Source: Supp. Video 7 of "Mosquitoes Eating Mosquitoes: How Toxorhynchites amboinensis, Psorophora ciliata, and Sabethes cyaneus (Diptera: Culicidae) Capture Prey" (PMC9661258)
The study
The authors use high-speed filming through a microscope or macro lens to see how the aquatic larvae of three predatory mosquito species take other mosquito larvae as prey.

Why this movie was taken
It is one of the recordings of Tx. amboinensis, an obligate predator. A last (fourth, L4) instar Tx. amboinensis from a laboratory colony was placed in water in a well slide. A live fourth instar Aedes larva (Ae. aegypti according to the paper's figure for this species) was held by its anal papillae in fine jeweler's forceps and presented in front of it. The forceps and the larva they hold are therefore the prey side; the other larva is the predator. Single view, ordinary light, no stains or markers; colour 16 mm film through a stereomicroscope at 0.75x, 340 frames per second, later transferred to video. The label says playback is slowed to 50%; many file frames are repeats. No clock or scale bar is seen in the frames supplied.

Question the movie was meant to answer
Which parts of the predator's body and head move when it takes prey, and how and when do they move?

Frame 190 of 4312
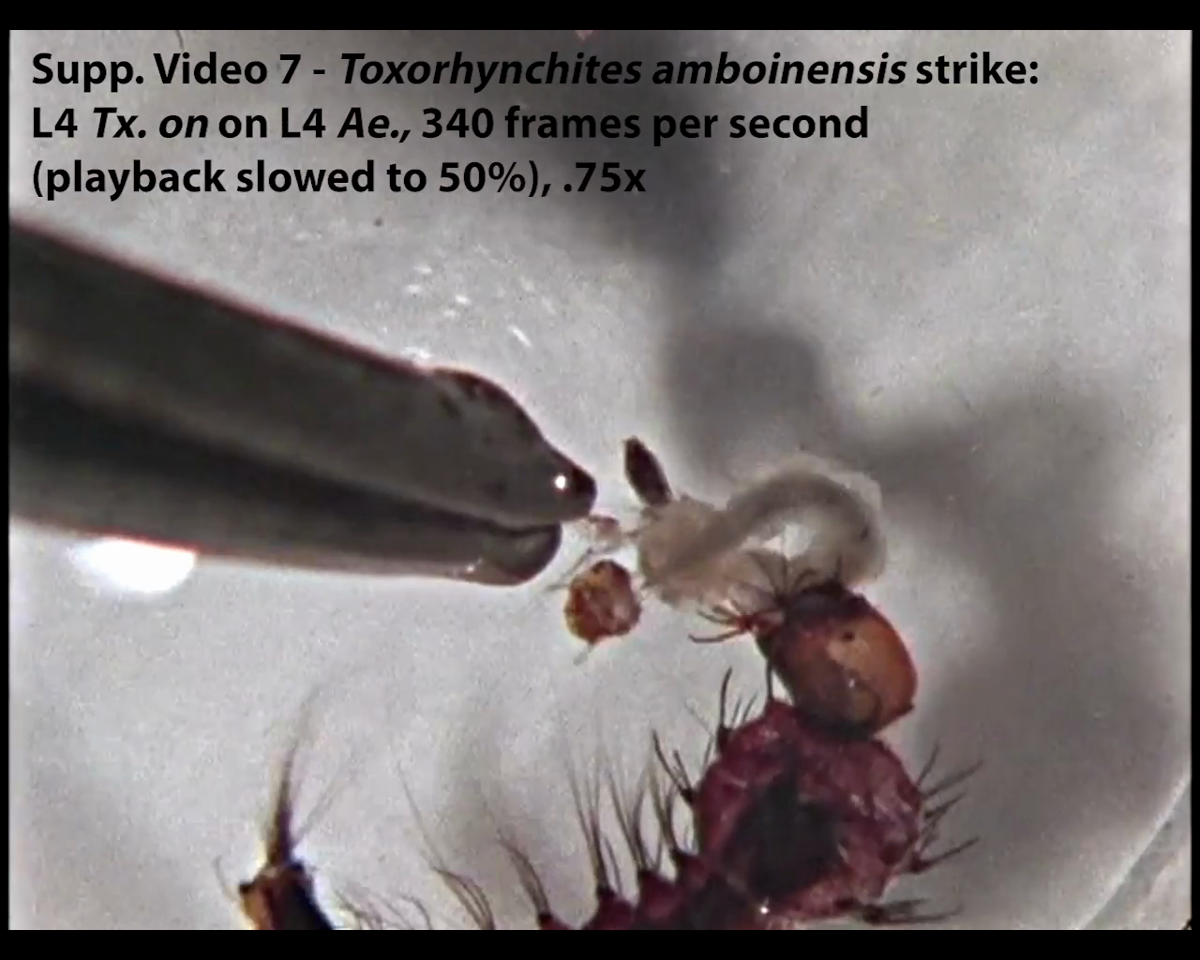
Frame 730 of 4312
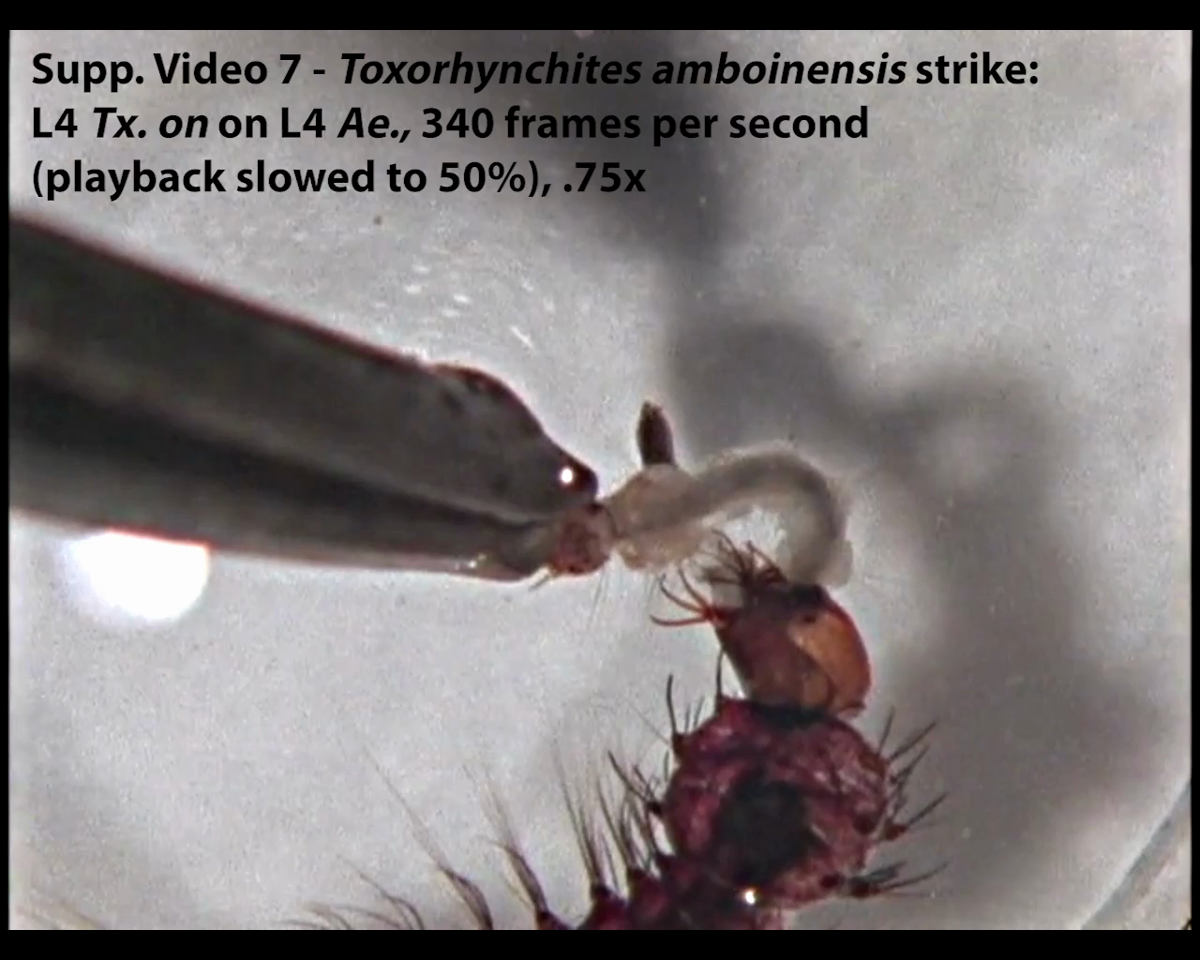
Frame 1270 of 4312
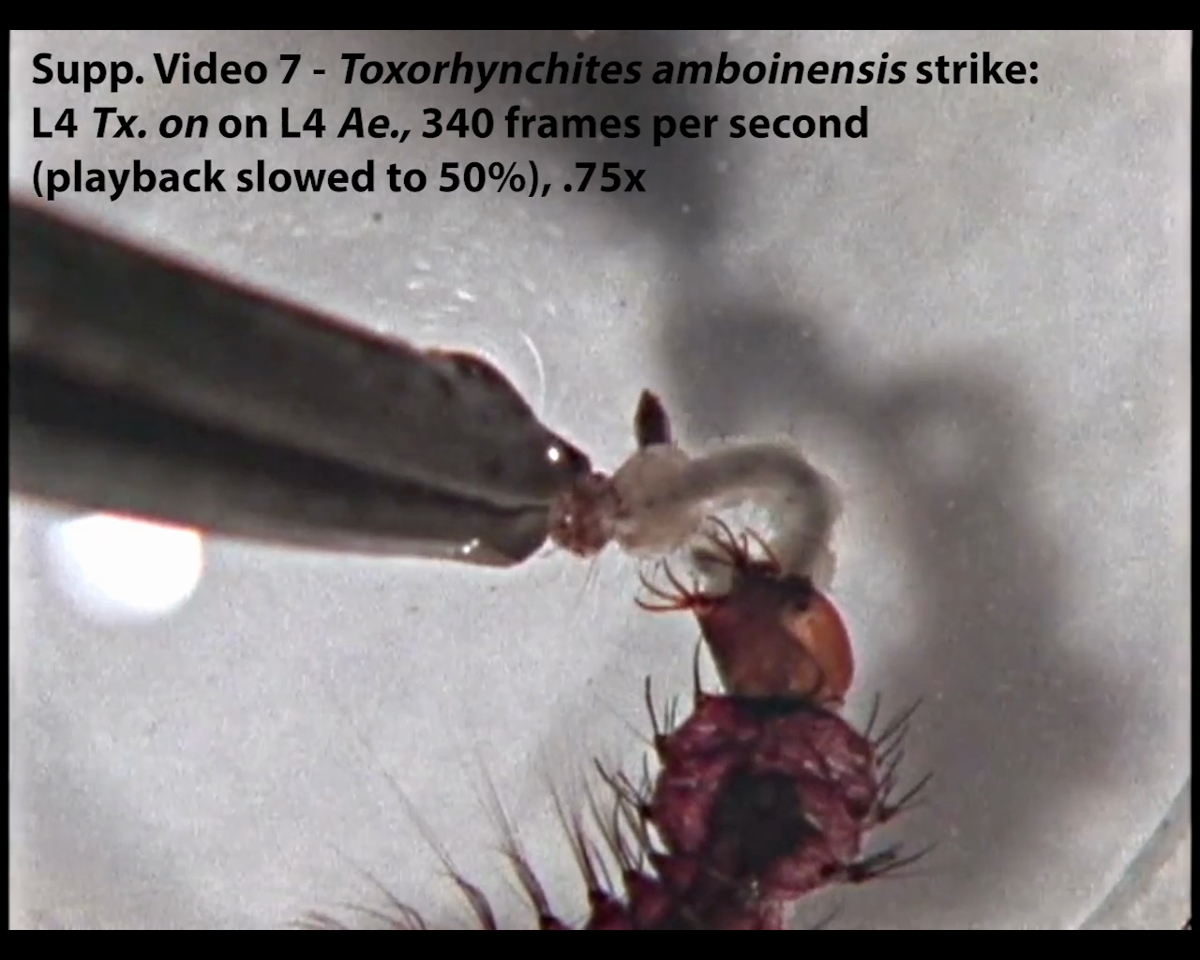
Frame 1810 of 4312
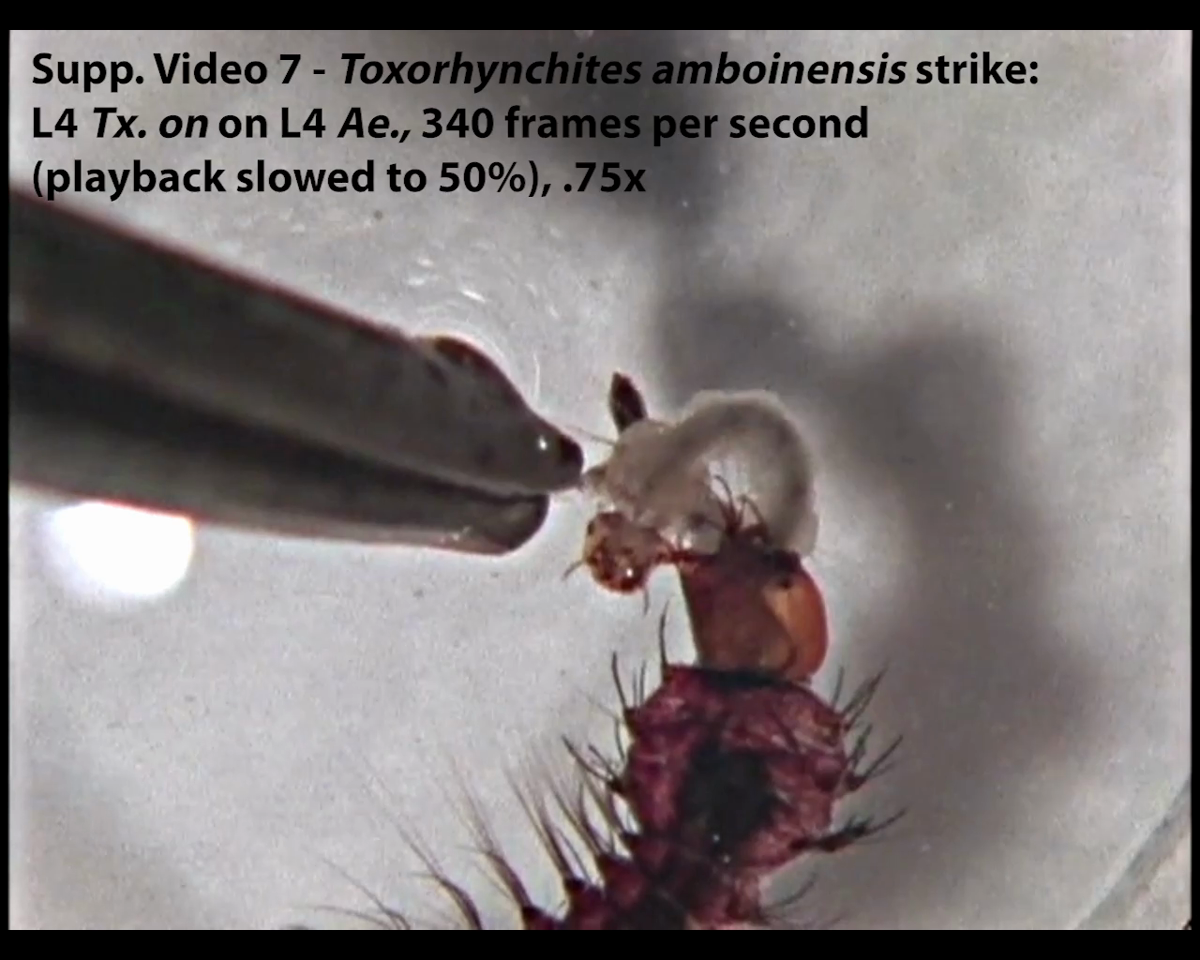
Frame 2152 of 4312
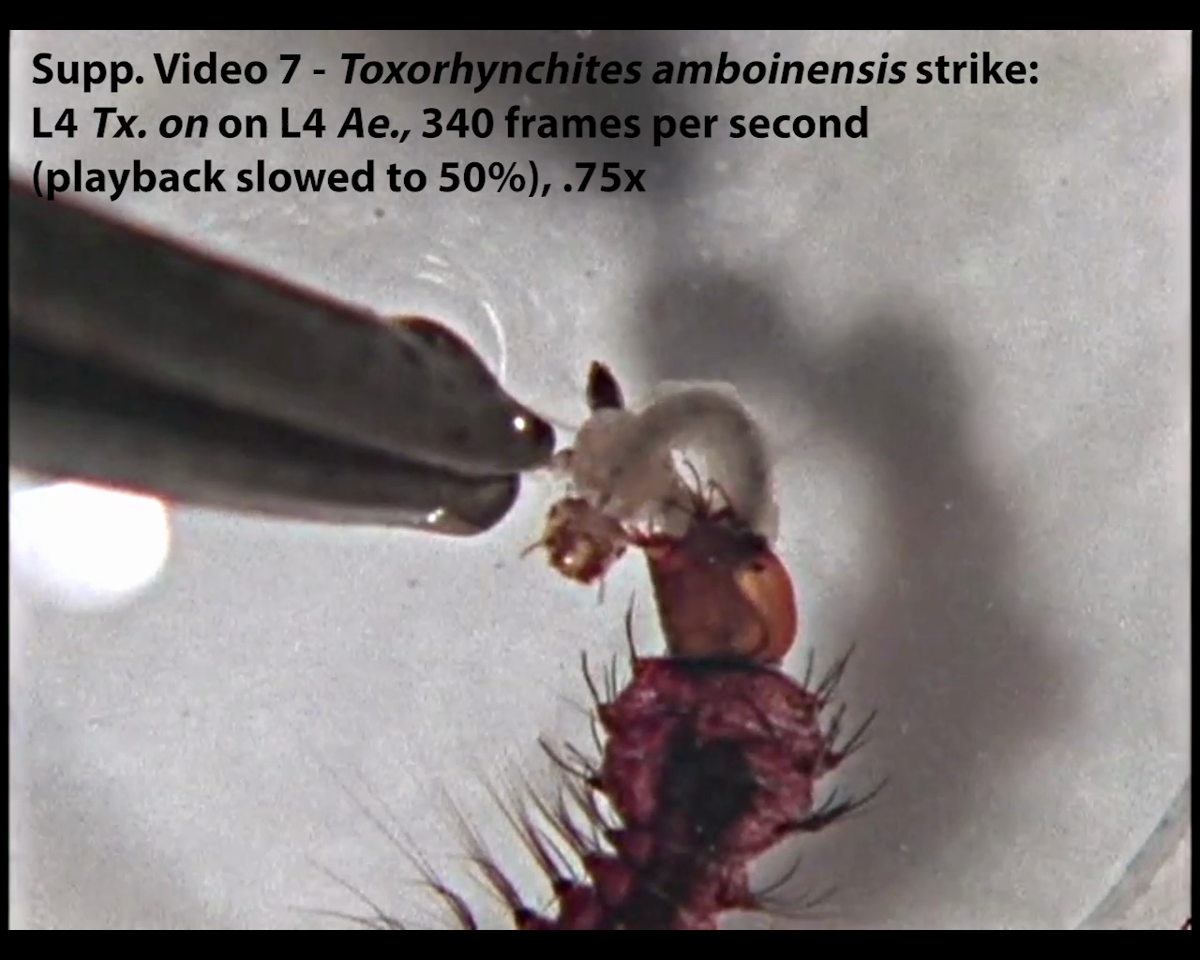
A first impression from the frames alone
The brushes stay spread long after the neck reseats, then fold with no neck movement. Curved filaments remain splayed from capture to about 2710, with some free of the prey for much of that time, and are gone by 2833 while the head stays seated. Strike pressure shared by neck and brushes would predict linked timing. Separate muscle control, residual pressure confined to the head, or a stiff open state closed by muscle could explain the gap. The rear abdomen is out of view by then, so a pressure change cannot be excluded.

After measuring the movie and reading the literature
Capture brushes fold long after head is withdrawn
In one filmed strike a predatory mosquito larva keeps its comb-like capture brushes spread for about two-thirds of a second after pulling its head back, then folds them while the head stays nearly still; the source paper already shows this order of events.

Not tested, first: no film here records pressure or muscle, the rear of this larva is out of view when the brushes fold, and every prey was held in forceps. The cause of folding is therefore open.

A Toxorhynchites larva strikes by pushing its head forward on an extended neck while two palatal brushes fan into a basket over the prey. The first reader noticed that the brushes stayed spread after the neck went back, then folded with the head still.

The observation holds in this strike. The neck gap is open to about frame 73, closes at 81-97, and the head has bedded in by about 190. The brushes remain fanned to about 2777. Then the right fan closes to a hook and drops, while the left folds away, all by about 2857. A left-brush index falls from 787 to 76 between 2769 and 2801. Head-thorax distance varies by about 1 px in that window, and the tracker recovers an imposed 1 px shift. With about 11 file frames per film frame (inferred), the brushes outlast neck withdrawal by roughly 0.7 s and fold in 20-25 ms.

Several measurements go the other way. Head-thorax distance creeps up by 3 px before the fold, and the front body's forward slide ends close to it. The prey's head leaves the left brush about 20 ms before folding.

Brushes outlasting head withdrawal is seen in 3 of 3 Toxorhynchites strikes (S6, S7, S8). Folding was recorded in two. In S6 the head is seated while the brushes fold, but head and body turn at the same time, so neck stillness is established in one strike only. In Psorophora, S9 looks similar on a coarse sheet, but in S10 the brushes come down on the prey as the head arrives, so the claim is not extended to that species.

A single strike pressure that both extends the neck and keeps the brushes open is a poor fit, but a withdrawn neck is not a pressure gauge. S6 shows no trunk-width step at folding, without a clean positive control. Separate muscular retraction is likely but inferred.

The source paper has the core. Fig. 5e shows the basket grasping prey as the head returns, Fig. 5f the basket retracting. The text describes retraction as the reverse of the two-step opening, and suggests forceps may prolong the basket. What remains is a hold time and a neck measurement from one strike: a quantification of a reported event, not a new finding.

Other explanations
1. Residual or head-confined pressure holds the brushes open. For: a seated head does not prove low pressure, because neck muscles could hold it in. Against: folding is rapid, stepwise and different on the two sides. About 20%.

2. Abdominal or trunk change sets the fold. For: in S7 the forward slide of the front body ends close to the fold, and in S6 the body turns while the brushes fold. The rear is out of view in S7. Against, weakly: S6 trunk widths show no step over 561-621, changing under 2 half-resolution pixels, though they drift down slowly (e.g. 52 to 50 over 521-681). The S6 mask was unstable during the strike, so the test has no clean positive control and excludes nothing. About 15%.

3. The prey holds the brushes open. Against: left filaments are splayed while clear of prey at 217-617. For: prey head near the left brush from about 1480 to 2700 swings off at about 2713-2761, some 20 ms before the fold. One event. About 10% as sole cause, about 30% as a trigger.

4. Artefact (repeats, splice, focus, occlusion). Against: intermediate folding positions in successive kept frames. Under 3%.

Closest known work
PMC9661258 (source paper, opened) is the nearest: same strike, same order, same two-step retraction. Left as new: the approximate hold time (0.7 s in one strike) and the neck-stillness measurement in that strike. Linley 1990: known only as cited there, not opened; brushes opening and prey capture in Tx. amboinensis and Tx. brevipalpis, fanned baskets missed according to the source. PMC11213640 (Toxorhynchites review, opened): no match for palatal, brush or mandible. PMC10164139 (Tx. splendens feeding): not opened; abstract concerns prey consumption. Searches for brush muscle or pressure mechanism found nothing closer.

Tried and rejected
Colour segmentation of the neck gap failed, the head mask catching only the pale cheek patch; replaced by template tracking with synthetic shifts. Right-brush index read zero and was discarded. First S6 trunk analysis gave no output; the repeat is stable late but unreliable during the strike. Delays in S6 and S8-S10 are not given in seconds because frame repeats differ between files. The earlier wording that the order repeats in 4 of 4 movies was narrowed, because S10 is ambiguous and S9 was viewed only coarsely.

